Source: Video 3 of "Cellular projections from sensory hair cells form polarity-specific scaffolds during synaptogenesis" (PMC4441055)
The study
The authors film lateral-line neuromasts, small clusters of mechanosensory hair cells, in living, anaesthetised zebrafish larvae 2–4 days post-fertilization. They combine time-lapse confocal microscopy with serial block-face electron microscopy to study how newly born hair cells become innervated.

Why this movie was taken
It follows a nascent hair cell, at the lower left of the cell cluster, in a neuromast with its nerve supply present. Hair cells are green and afferent terminals magenta; the exact line is not stated for this movie, but is probably myo6b:actin-GFP with mCherry-labelled lateral-line neurons. White marks where green and magenta overlap in the image. Single panel, viewed tangentially to the body surface; by the paper's convention anterior is left and dorsal up. The segment covers 7.5 h in 30 frames, so about 15 min apart if evenly spaced (the methods give 20 min). No clock or scale bar is visible.

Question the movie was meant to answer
How do the shape of the nascent hair cell and its contacts with afferent terminals change over time, and are the two related?

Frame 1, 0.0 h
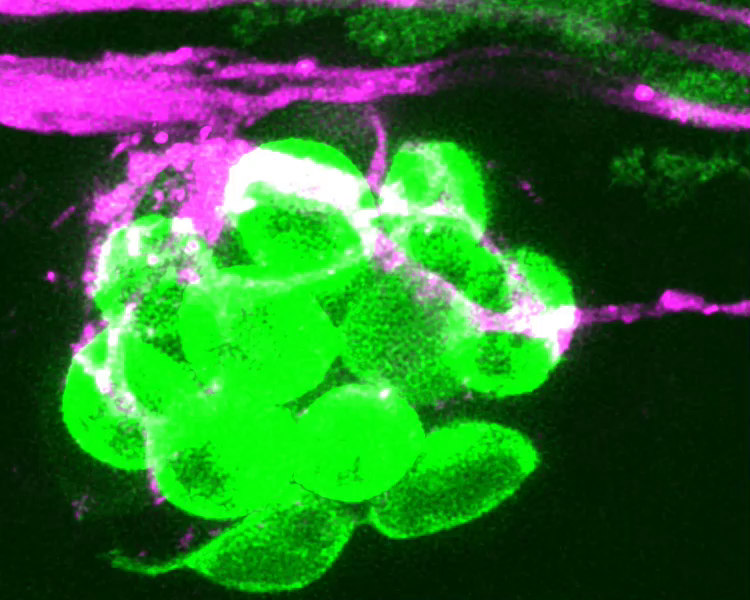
This neuromast is a small sense organ in the skin: hair cells turn water motion into transmitter release at their bases, and afferent terminals carry the signal to the brain. The lateral-line nerve passes dorsal to the cluster and sends branches into it, and the unlabelled space around the hair cells is probably occupied by supporting cells. In other work, hair cells arise as sister pairs when a progenitor divides, and the sisters take opposite hair-bundle polarities; each afferent favours one polarity (PMC5997450). A newborn cell therefore has to gain a suitable partner, and the movie asks whether its shape changes go along with that contact.

Most hair cells here look established, rounded and strongly labelled, and several have afferent terminals running along and between them, though overlap in the image does not prove a synapse. Two dimmer cells with bright edges lie at the ventral margin, touching at a narrow point. They are probably young, and possibly sisters. The anterior one, the nascent cell to follow, has extended a tapering process from its soma toward the cluster's anterior side, while its neighbour is smooth and ovoid. A short afferent twig already projects ventrally from between the anterior hair cells but stops short of the process, with only scattered afferent specks in the gap, so stable innervation is not evident. The process may be searching for a terminal, but one frame cannot show this.

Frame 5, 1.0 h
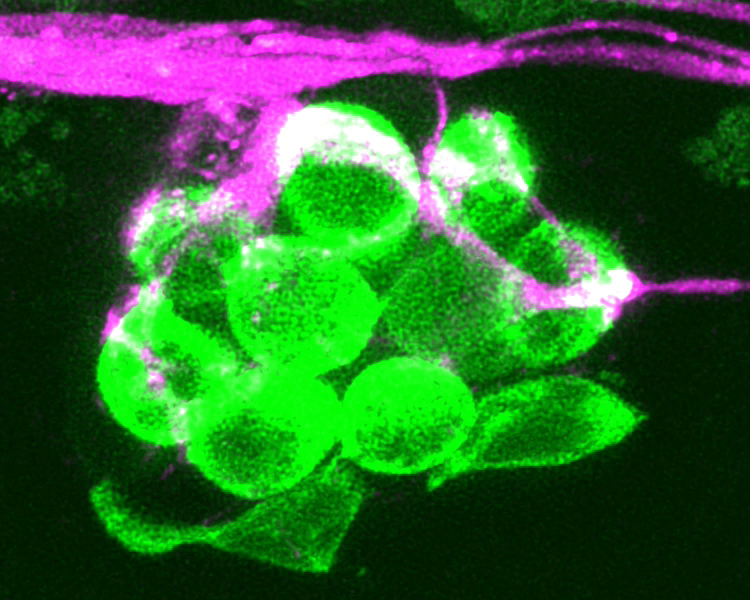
The nascent cell is remodelling its process within tens of minutes. The thin process thickens, briefly forks at 0.8 h with a short ventral spike, then loses that spike. By 1.0 h it is a broad arm with its end curved dorsally, along the anterior flank of the established hair cells, where afferent terminals lie. The soma has become angular, as if pulled or anchored at its corners. This speed suits actin-driven protrusion and retraction, probably with some adhesion to surrounding supporting cells.

Its possible sister is active too: it puts out a pointed posterior extension by 0.5 h, mostly withdraws it by 0.8 h, and is tapered at both ends by 1.0 h. The two cells have lost their narrow contact, so protrusiveness may be a general trait of young hair cells.

The afferent side is probing as well. The ventral twig changes its tip in every frame, with short beaded or branched ends at 0.3–1.0 h, and a faint separate thread comes down to the end of the arm at 0.3–0.5 h. That thread is gone by 0.8 h and faint threads over the soma also come and go, so no lasting contact is evident. The larger terminals on the mature cells keep their arrangement.

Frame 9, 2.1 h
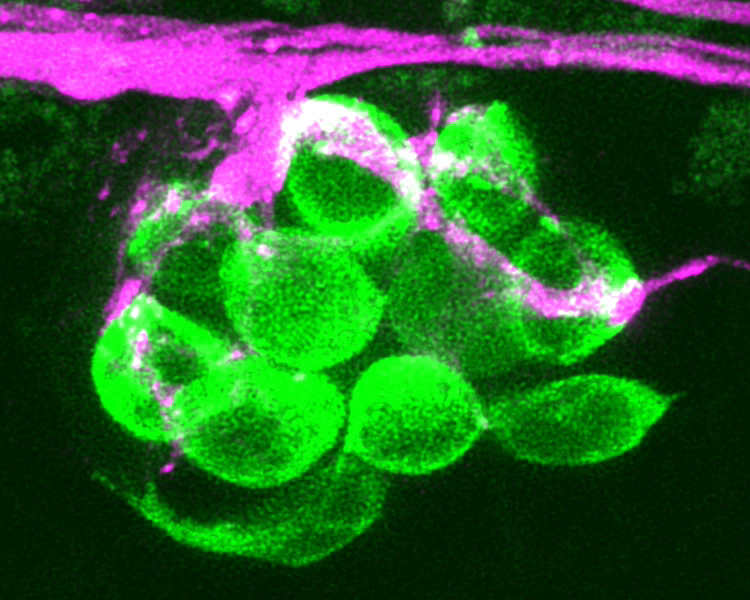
The nascent cell keeps its reach toward the anterior side but reorganises it. The narrow neck between soma and arm fills in by 1.6 h, and by 2.1 h the angular soma and arm have merged into a smooth crescent beneath the mature hair cells. Its anterior end thins to a fine filament, with a short spike on its dorsal side. Cytoplasm and cortical actin are probably being redistributed along the process.

A first brief afferent touch occurs during this reach. A thin afferent thread, separate from the ventral twig, closes on the dorsally curved tip of the arm at 1.3 h, meets it at 1.6 h and is fainter by 1.8 h; at 2.1 h only a faint trace remains above the dorsal spike. The arm is losing its hook as the thread fades, so this touch does not hold the shape. The twig meanwhile stays short and brightens, ending close to the spike without visibly joining it, and an afferent streak on the soma at 1.3 h does not last. Both partners are therefore exploring the same gap.

The possible sister withdraws its anterior tail, squares off posteriorly, then grows a fine posterior spike. A small afferent speck recurs from 1.3 h where it meets a mature hair cell, perhaps an early contact. The main terminals on the mature cells remain in place.

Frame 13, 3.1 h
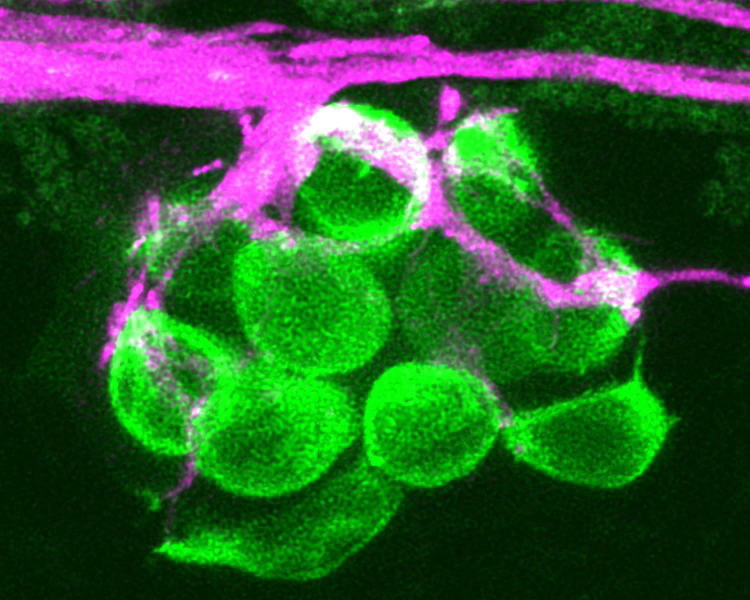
The nascent cell retracts its anterior process and then regrows it, and this time it meets the afferent twig more closely. The crescent loses its fine filament by 2.3 h and is a blunt body by 2.6 h, with a small spike posteriorly. It re-extends at 2.8 h and by 3.1 h tapers to a bright, probably actin-rich tip. Meanwhile the twig, which persisted through the retraction, lengthens ventrally into the space the process had left, and by 3.1 h a faint thread from its end runs down to that tip. A hair-cell speck beside the twig may be part of a fine protrusion. Both partners are therefore converging, but apposition is not yet a synapse, and one frame does not show stability.

The possible sister cycles faster: a ventral spike at 2.3 h is gone by 2.6 h, then a thin dorsal one rises toward the posterior afferent terminal and persists to 3.1 h. The afferent speck at its anterior end also persists, joined by a thread from 2.8 h, strengthening the case for an early contact there. Being touched evidently does not stop this cell protruding.

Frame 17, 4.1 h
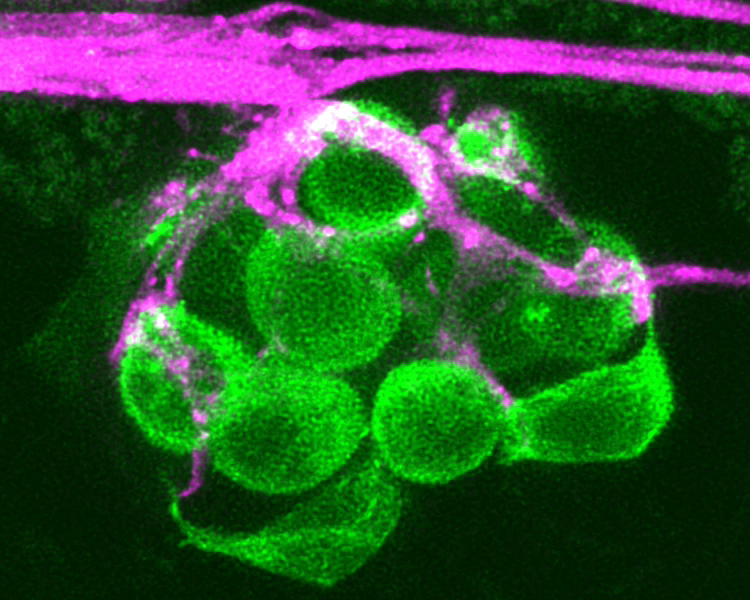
The nascent cell now keeps its process close to the afferent twig, the most sustained pairing so far. Its anterior end blunts and sends a dorsal filament toward the twig by 3.4 h, then curves dorsally; by 4.1 h a slender arm hooks up almost to the twig's end. The twig, bulb-tipped at 3.6 h, also becomes more strongly labelled. Both partners are probably stabilising each other, perhaps by adhesion, though a narrow gap still comes and goes and no synapse can be inferred. The soma keeps remodelling: posterior and ventral spikes at 3.4 h smooth out, and a ventral corner forms by 4.1 h.

The possible sister turns its thin dorsal spike into a broad, tapered process by 3.9 h that reaches the posterior terminal, whose ventral knob has extended to meet it. The afferent thread at its anterior end also strengthens, so this cell may be sampling two branches at once. The mature cells stay rounded.

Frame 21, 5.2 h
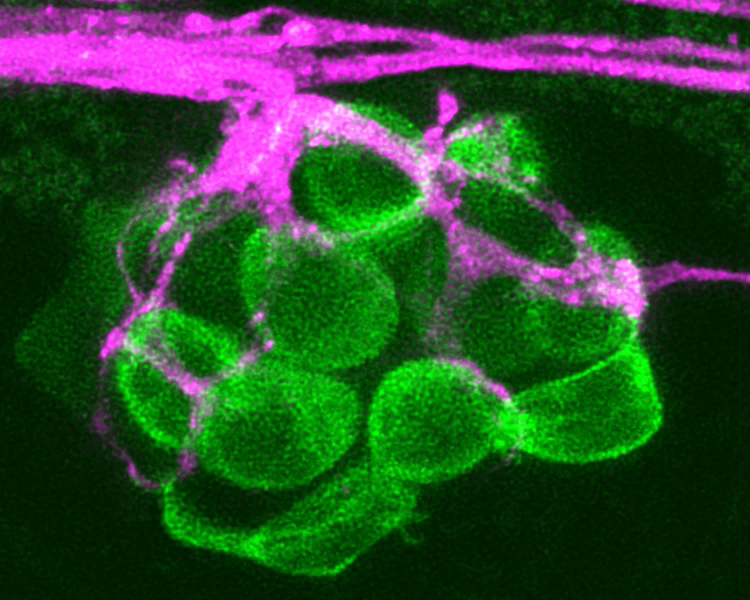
The afferent and the nascent cell now meet, and the cell's process consolidates. By 4.4 h the twig reaches the tip of the arm; at 4.7 h its end bends anteriorly past it. By 4.9 h that bent end runs on to a second, fainter strand anterior to the innervated hair cell, so the afferent forms a loop around the cell's ventral side, and at 5.2 h the arm tip still meets the loop's ventral bend. The slender hooked arm has meanwhile become a broad, blunt process, so contact coincides with stabilisation. Adhesion at the tip may anchor it and allow actin and cytoplasm to fill in behind, though thickening could also be independent maturation. No synapse can be inferred.

The cell is not quiescent: its posterior end puts out short, fine filaments by 5.2 h.

The possible sister rounds ventrally and shortens its dorsal process to a corner that stays at or near the posterior terminal. At its anterior end the afferent gains ground: by 5.2 h a thin thread crosses the cell's end toward its ventral side. A beaded thread also emerges between mature hair cells by 5.2 h, so the established innervation is less static than its larger terminals suggest.

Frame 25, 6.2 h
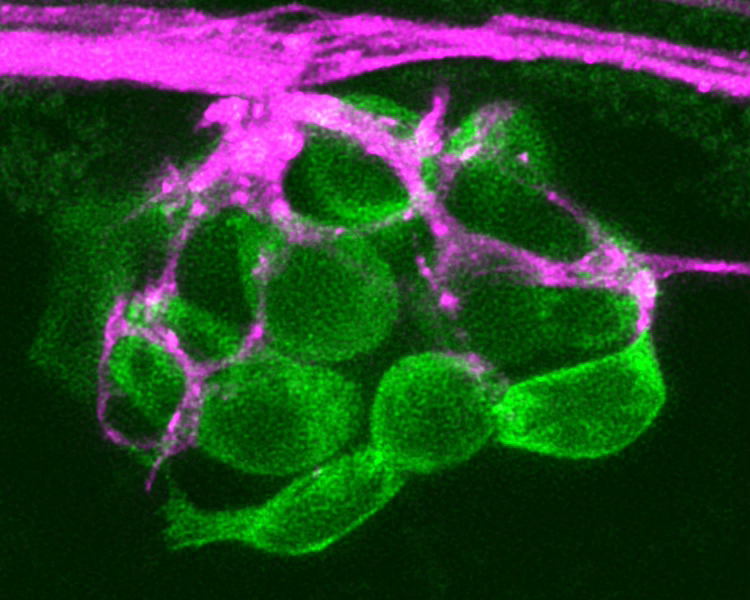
The pairing fails because the nascent cell loses its arm, while the afferent goes on probing the place it left. At 5.4 h the arm has become a thin-walled taper whose fine point still touches the afferent loop. By 5.7 h it has collapsed to a short stub. The loop's ventral bend rides up dorsally, but the loop stays intact and sends two thin prongs ventrally, farther than the afferent reached at 5.4 h, one ending close to the arm's faint remains. Broad contact was therefore not enough to keep the arm. The prongs could be new filopodia, or threads left stretched as adhesion gave way, and which side let go first is unclear.

Regrowth is quick: by 5.9 h the cell sends out fine, frayed, looping filaments and the prongs are replaced by a bulb-tipped twig. By 6.2 h the filaments have filled into a thicker process with a ragged end, probably actin-rich, and the twig, now fine-tipped, points toward it across a gap.

The possible sister also loosens its hold at 5.7 h: its dorsal corner flattens, leaving a fine filament beside a thread from the posterior terminal, as spikes sprout elsewhere. By 5.9 h the corner is back against the terminal. An afferent thread crosses its anterior end until 5.7 h and then shortens. Nearby, a beaded afferent sprout grows between mature cells.

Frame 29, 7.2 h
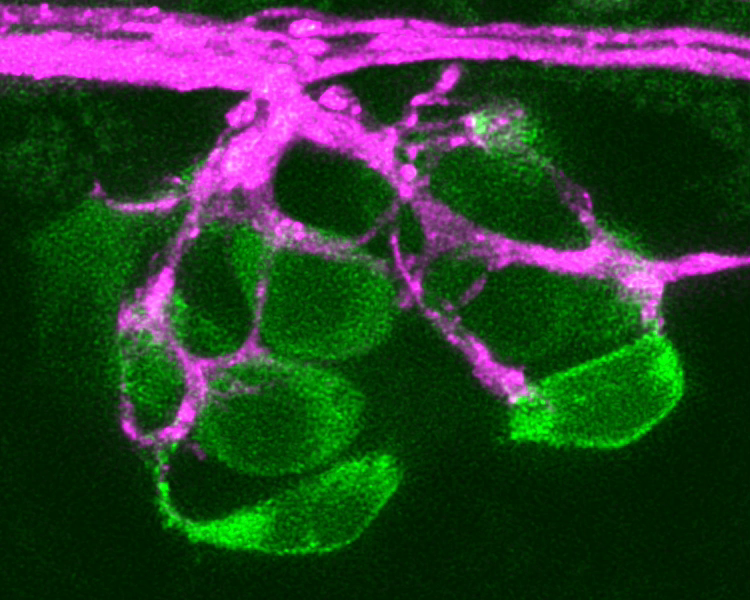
The nascent cell finds its afferent again, and this time its own process closes most of the gap. By 6.5 h the twig's tip lies among the frayed filaments of the arm, and by 6.7 h the arm has curved dorsally to meet it. The twig then shortens to the ventral end of the afferent loop, yet the meeting persists: by 7.0 h the arm has thinned into a long, hooked filament, with a second short branch pointing anteriorly, and at 7.2 h it still reaches the loop. A fine afferent thread then runs down most of the filament toward the soma. Adhesion probably holds the filament, so contact need not go with the thick arm seen at 5.2 h. Whether this becomes a synapse remains unknown.

The possible sister is explored from both ends: at 6.5–6.7 h threads from the anterior strand and the posterior terminal extend over its surface, then mostly withdraw. It loses a ventral spike after 6.7 h, and a swollen afferent strand abuts its anterior corner by 7.2 h, while its dorsal corner keeps the posterior terminal. The round hair cell between the two young cells vanishes after 6.7 h without debris, and a dorsal hair cell fades too, so the focal plane probably shifted, which may exaggerate that strand's growth; loss of the round cell is not excluded.

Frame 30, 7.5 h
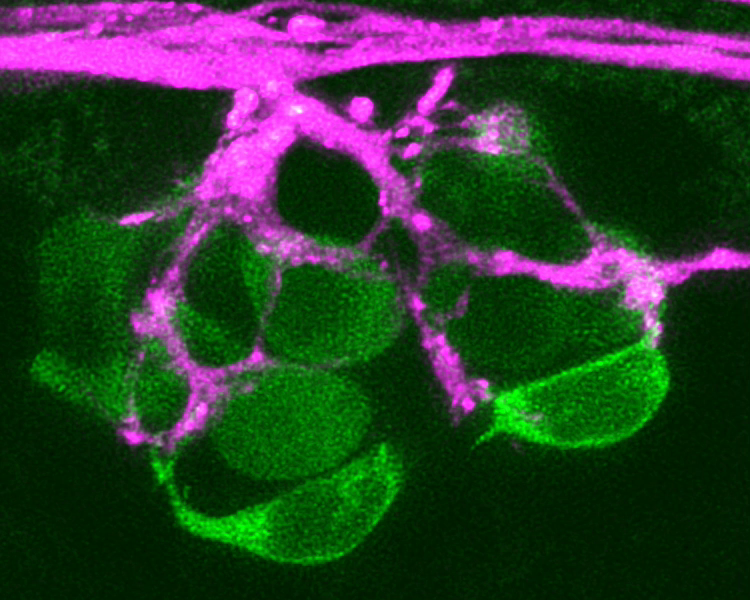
The nascent cell holds its regained contact at the tip through this last interval and begins to consolidate behind it. The long filament of 7.2 h is now somewhat shorter and thicker, with a broader base, and its tip still meets the ventral end of the afferent loop. The fine afferent thread that ran down the filament at 7.2 h is gone, and the loop's anterior strand has thinned, so the afferent is still remodelling. Adhesion probably holds the tip while actin and cytoplasm fill in behind it. The earlier broad arm collapsed, however, so this may not last.

The possible sister keeps its dorsal corner on the posterior terminal. At its anterior end the swollen afferent strand has pulled back and frayed, leaving small knobs beside the cell's tip, which has narrowed and sprouted a thin filament. That contact is now looser.

Over the movie, the nascent cell's reach and the afferent's approach often go together, but contact is made, lost and remade; its cause and any synapse remain unproven.

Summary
A newborn hair cell must gain an afferent partner before it can pass signals to the brain. Here it takes part actively, remodelling a process within tens of minutes while afferent branches probe the same gap. At 0.0 h the nascent cell already had an anterior process, and a short afferent twig already projected into the gap. A separate afferent thread touched the arm briefly at about 1.6 h. The process became a crescent by 2.1 h, retracted by 2.6 h, then regrew to meet a thread from the lengthening twig at 3.1 h and hooked dorsally toward it by 4.1 h. Broader contact lasted from 4.4 to 5.4 h. The arm then collapsed at 5.7 h although the afferent still reached into the gap. The two met again from about 6.5 h and were still together at 7.5 h. The neighbour, possibly its sister, lost many spikes but kept a dorsal corner on the posterior terminal from about 3.9 h, apart from a lapse at 5.7 h. Afferents among mature cells also sprouted. In other work, hair cells make dynamic basal projections 5–15 h after birth and largely finish forming ribbon synapses later (PMC5997450), which fits this behaviour. Actin-driven protrusion and adhesion probably underlie these changes, but neither was measured.

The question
The movie answers this partly. The nascent cell's shape is clearly dynamic, and its contacts form, break and re-form. The two are related in place and sometimes in time: the arm hooks toward the twig at 4.1 h, is thick on contact by 5.2 h, and meets the afferent again at 6.5–7.5 h. The relation is loose, however. The cell was protruding before any lasting contact (0.0–2.1 h), the thick arm collapsed straight after a sustained meeting, and at 7.2 h a thin filament held contact. A companion movie of a neuromast without lateral-line neurons shows nascent cells making similarly large projections, so the nerve is not needed to start them. One cell, limited time resolution and a probable focal shift cannot show which partner leads or whether a synapse formed; synaptic markers would be needed.

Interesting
The nascent cell's main process pointed anteriorly from 0.0 h and regrew that way after each collapse. The afferent twig lay on the same side throughout, so it could be a cue, but in the companion movie without lateral-line neurons the anterior young cell also reached anteriorly. A path between supporting cells or the cell's own polarity is therefore at least as likely. Confidence is moderate, from two cells; scoring direction in many denervated neuromasts with labelled supporting cells would test it.

At 5.7 h the cell's arm collapsed while the afferent sent two thin prongs into the space it left. These could be filopodia seeking the lost partner, or threads stretched as adhesion failed. Confidence is low from one episode; faster volumetric imaging of many pairs, with adhesion perturbed, would test it.

The two young cells engaged separate afferent regions, the posterior contact being steadier. If they are sisters, this could be early polarity-specific partner choice, or simply proximity. Confidence is low; filming the progenitor's division, labelling single afferents and scoring bundle polarity and synaptic markers would test it.

